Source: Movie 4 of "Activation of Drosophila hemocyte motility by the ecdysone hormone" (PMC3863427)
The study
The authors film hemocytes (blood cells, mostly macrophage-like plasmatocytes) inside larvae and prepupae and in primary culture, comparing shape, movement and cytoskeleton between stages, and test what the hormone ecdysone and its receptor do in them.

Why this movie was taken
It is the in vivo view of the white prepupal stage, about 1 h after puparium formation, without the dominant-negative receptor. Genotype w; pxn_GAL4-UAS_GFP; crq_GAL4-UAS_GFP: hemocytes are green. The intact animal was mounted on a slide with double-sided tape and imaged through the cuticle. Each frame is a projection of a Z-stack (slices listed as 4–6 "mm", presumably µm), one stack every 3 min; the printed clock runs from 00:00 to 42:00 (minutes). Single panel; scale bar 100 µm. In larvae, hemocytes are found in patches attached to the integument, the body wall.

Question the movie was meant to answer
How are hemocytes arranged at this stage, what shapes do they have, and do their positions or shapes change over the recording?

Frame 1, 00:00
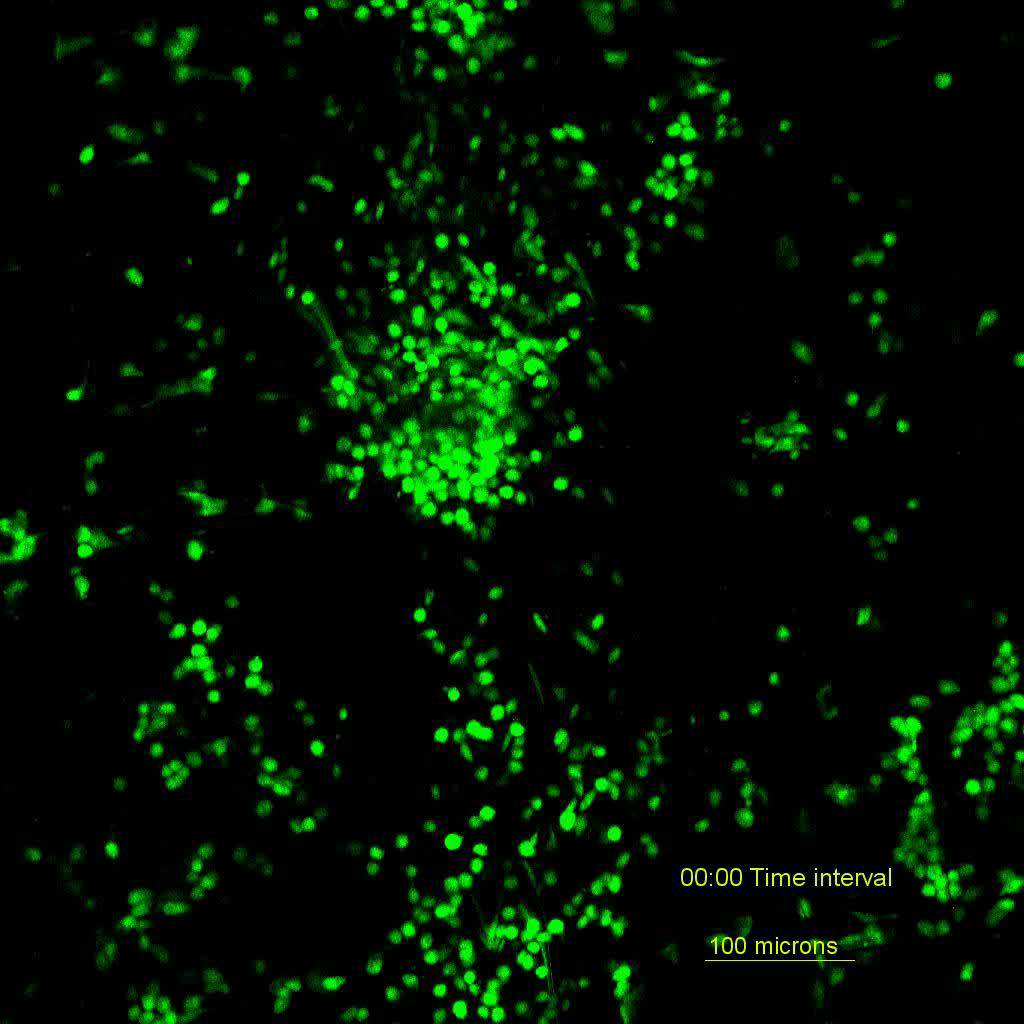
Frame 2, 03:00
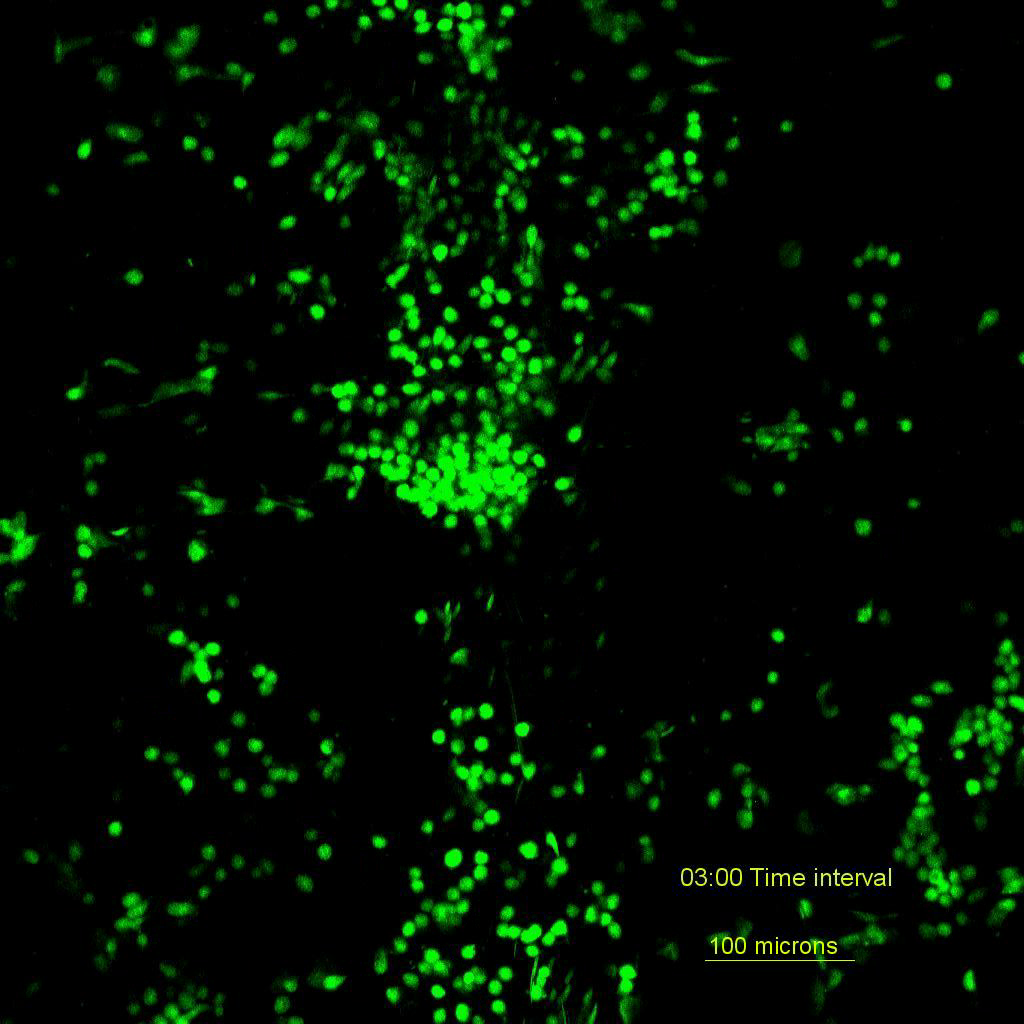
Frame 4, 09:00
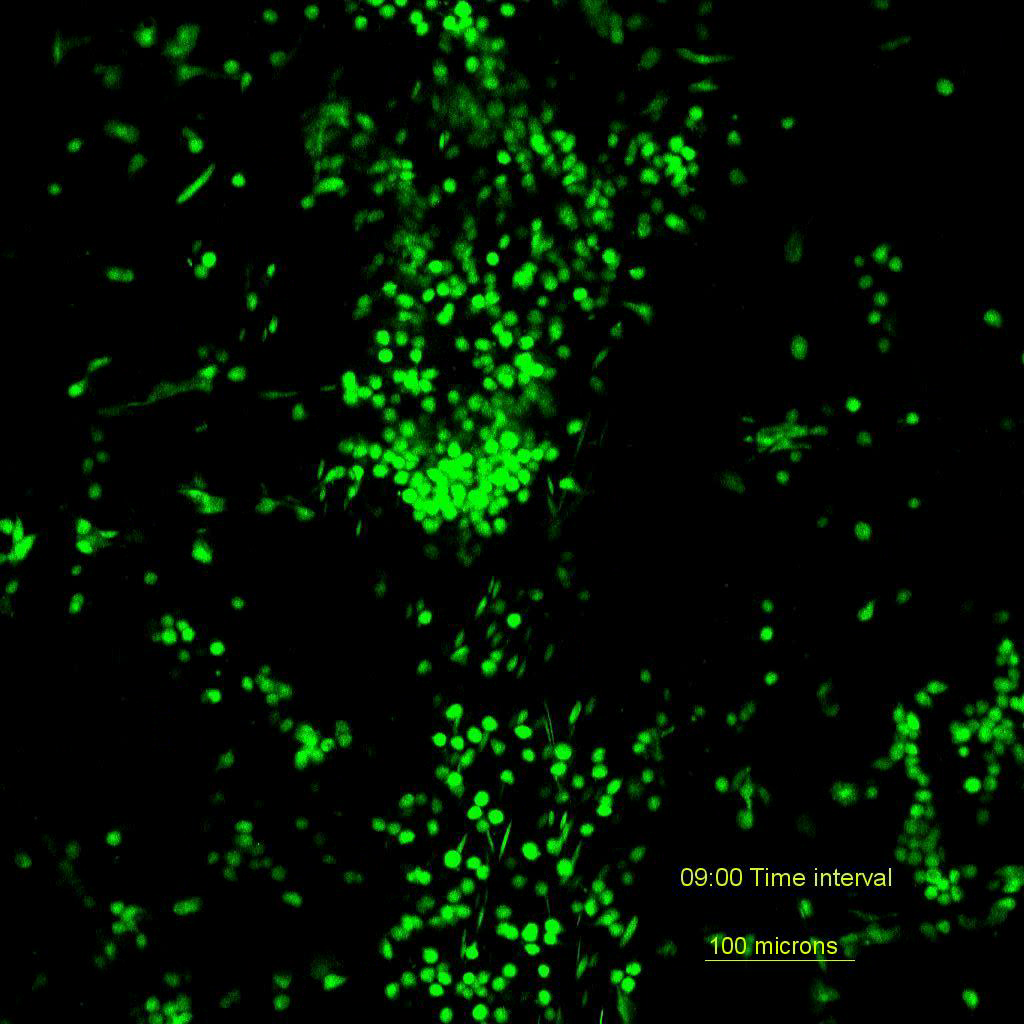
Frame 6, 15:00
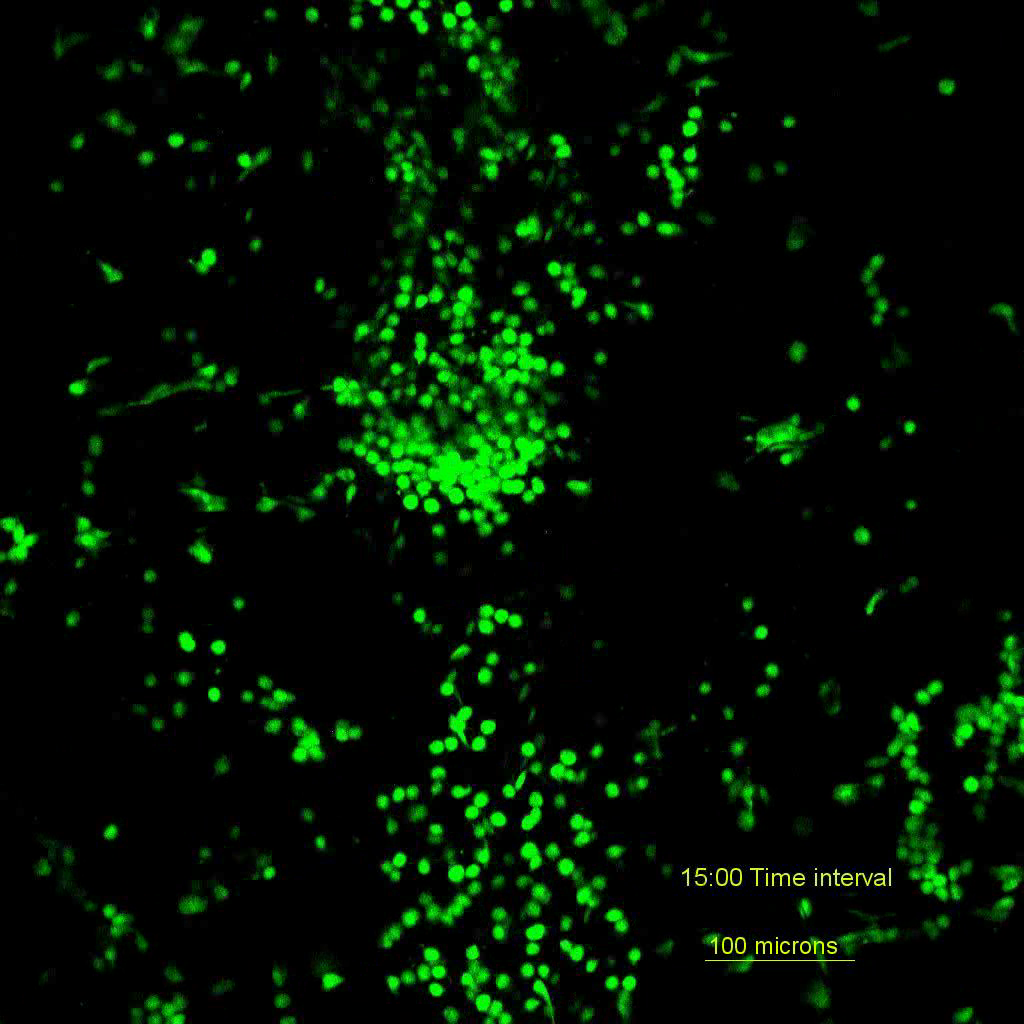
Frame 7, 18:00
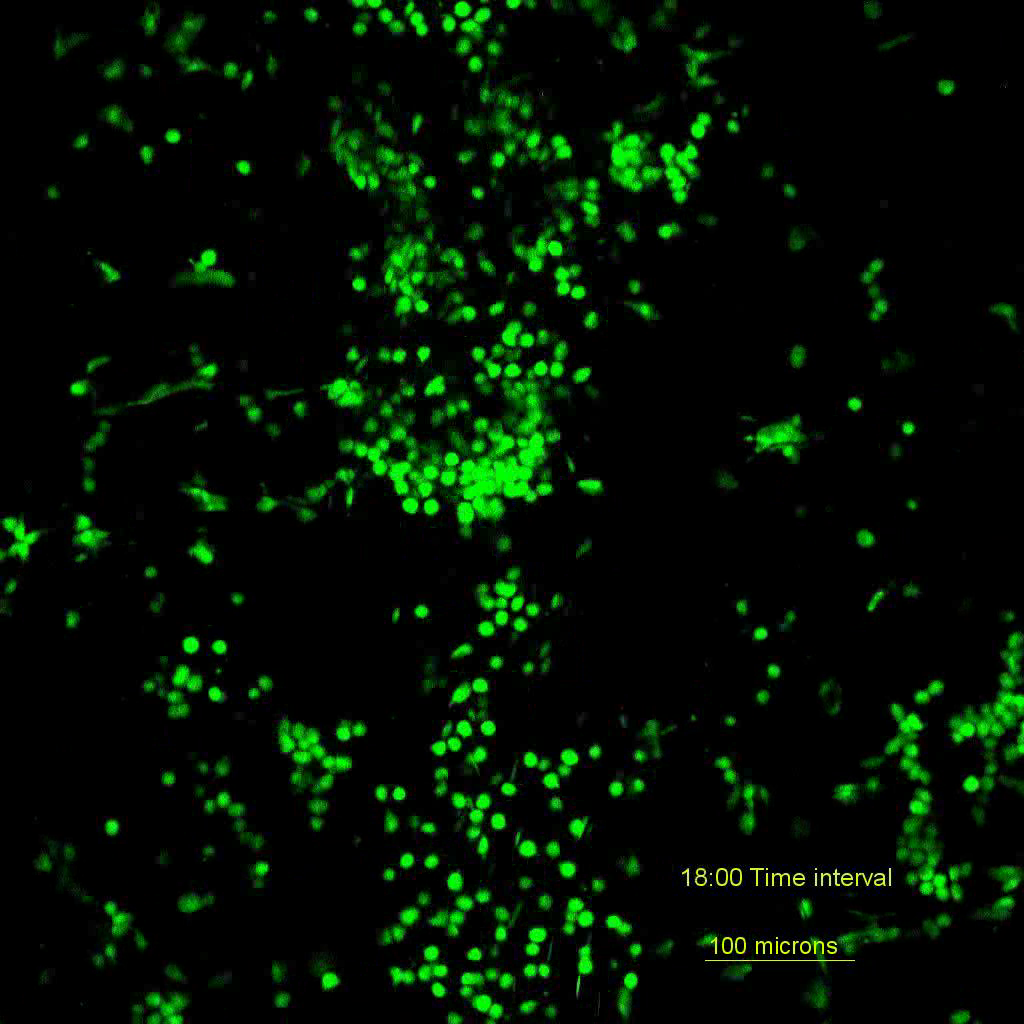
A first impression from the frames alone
The cluster has one sharp, fixed edge while cells exchange freely on its other side. Seen: hemocytes stay densest at the same end of the cluster in every frame. That end stops abruptly at a nearly empty gap, crossed by only a few cells (for example at 12:00 and 18:00). The opposite side grades into a sparse zone that empties and refills. A purely adhesive patch in an exchanging pool would not obviously be so one-sided. Inference: cells may pile up against a structure at a segment border (a fold, muscle or septum), in a flow stagnation zone, or on a sharply bounded adhesive site. The gap could also be a fast-flow or compressed zone where cells do not linger, or lie outside the imaged depth.

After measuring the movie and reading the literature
Fly blood-cell patch keeps one fixed border
In one young fly pupa, a patch of blood cells on the back kept one border in place in all 15 frames (42 minutes) although the cells packed there were rearranged or replaced; the border is probably the ordinary segmental limit of a patch formed in the larva.

The test that would name the cause, with tissue markers and beads in several prepupae, cannot be run on this movie, and the nearest substitute came out mixed: neither other in vivo movie repeats the full pattern. What follows concerns one edge in one animal.

In this white prepupa, hemocytes along the dorsal midline form a dense patch whose lower end stops at a dark band. The first reader was right about that. The edge stays in place in 15 of 15 frames, SD 2.8 µm averaged across the midline and 4-17 µm in narrow strips, with no drift to explain it. The band below is dimmer than all neighbouring zones in 15 of 15 frames, and the signal tails further above than below in 15 of 15.

The claim that cells exchange only on the other side did not hold. Cells at the packed end keep their positions less than a clump elsewhere in 14 of 14 frame pairs. They are steadier than the cells above over 3 min, in 12 of 14 pairs, but not over 30 min, 1 of 5. A synthetic static patch would have scored 0.93 or more. Replacement and shuffling cannot be separated at 3 min spacing. What is seen is that the place outlasts the arrangement of the cells.

The place is most simply a larval one. A second edge lies 317 µm away, cut by the frame. Late larval and receptor-blocked animals have bounded patches with gaps, so prepupal flow is not needed to make a border. Against this, larval edges shift by up to 39 µm SD, and the one-sided tail is seen in neither movie. The source figure shows a bowl packed at its lower end in the late larva and at 1 h, without comment; the latter is probably this animal. The text reports only that cells leave the patches and that currents could not be excluded.

Published work already describes segmental pockets with gaps, continuous exchange with circulation, re-forming clusters and dispersing prepupal patches. What is left is a measured, unmoving border during dispersal.

I infer a retained segmental site through which cells pass. A fold, muscle or flow trap remains possible and could explain the asymmetry. Limited depth may deepen the gap, since its cells are mostly dim. Mechanism is untested.

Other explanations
1. Physical trap or flow stagnation at a fold, muscle or septum, about 20% as main cause. For: fixed edge with changing cells, one-sided tail in 15 of 15 frames, asymmetry not repeated elsewhere. Against: borders exist in the late larva, described by the authors as having few circulating cells, and in receptor-blocked prepupae with slower change (high-pass correlation at 30 min 0.60 against 0.08). Needs beads and markers; cannot be run. Can coexist with adhesion.
2. Gap only outside imaged depth, about 10% as whole explanation, likely a contributor. For: crossing cells mostly dim, median 73 against 228; total depth unknown. Against: a few bright cells there, 217-240 at 06:00 and 09:00, most of them at the two rims of the gap, so this is weak evidence. Needs the separate slices.
3. Fast-flow zone, about 5%: 20% of 41 gap spots have aspect ratio above 1.8 against 9% of 146 below; small numbers, not testable at 3 min per stack.
4. Drift, brightness change, compression: rejected as causes of the edge or of the turnover.

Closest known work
Nearest: PMC4359741 (opened): sessile patches form a striped pattern and hemocytes continuously exchange with circulation, citing Babcock 2008 and Welman 2010 (not opened). Same: patch outlasts its cells. Differs: larva, no edge measurement.
PMC5537569 (opened): segmental Hematopoietic Pockets between muscle and epidermis, with alternating gap areas; dislodged cells re-adhere in 30-45 min. Differs: larva.
PMC3812043 (opened): prepupal central patches and lateral stripes; ecdysone-dependent active dispersal. Same stage; no edge or turnover in passages read.
PMC4357286 (opened): dorsal clusters re-form within 1.5 h of disruption; coverslip pressure alters the A7 cluster, probably through hemolymph flow.
Left as new: the measured constancy of one border while its cells change, in one wild-type prepupa.

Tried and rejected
Edge from drift or brightness: rejected. Static packed core: rejected by persistence in 14 of 14 pairs below the clump, and by a synthetic static control at 0.93-0.97. Raw correlation 0.75 in the packed band misleads, since a 20 px shift still gives 0.40. My own earlier reading that borders in the other movies are stable: withdrawn, larval edge SD 1-39 µm and one receptor-blocked edge about 15 µm. My earlier reading that receptor-blocked cells hardly exchange: narrowed, their high-pass correlation stays 0.60 but spot persistence falls to 0.18-0.29 at 30 min. Repeat of the one-sided tail: 0 of 2 movies. Gap strictly empty: rejected, 1-12 spots per frame. Direction of travel: not resolvable. Searches found no paper on this edge.

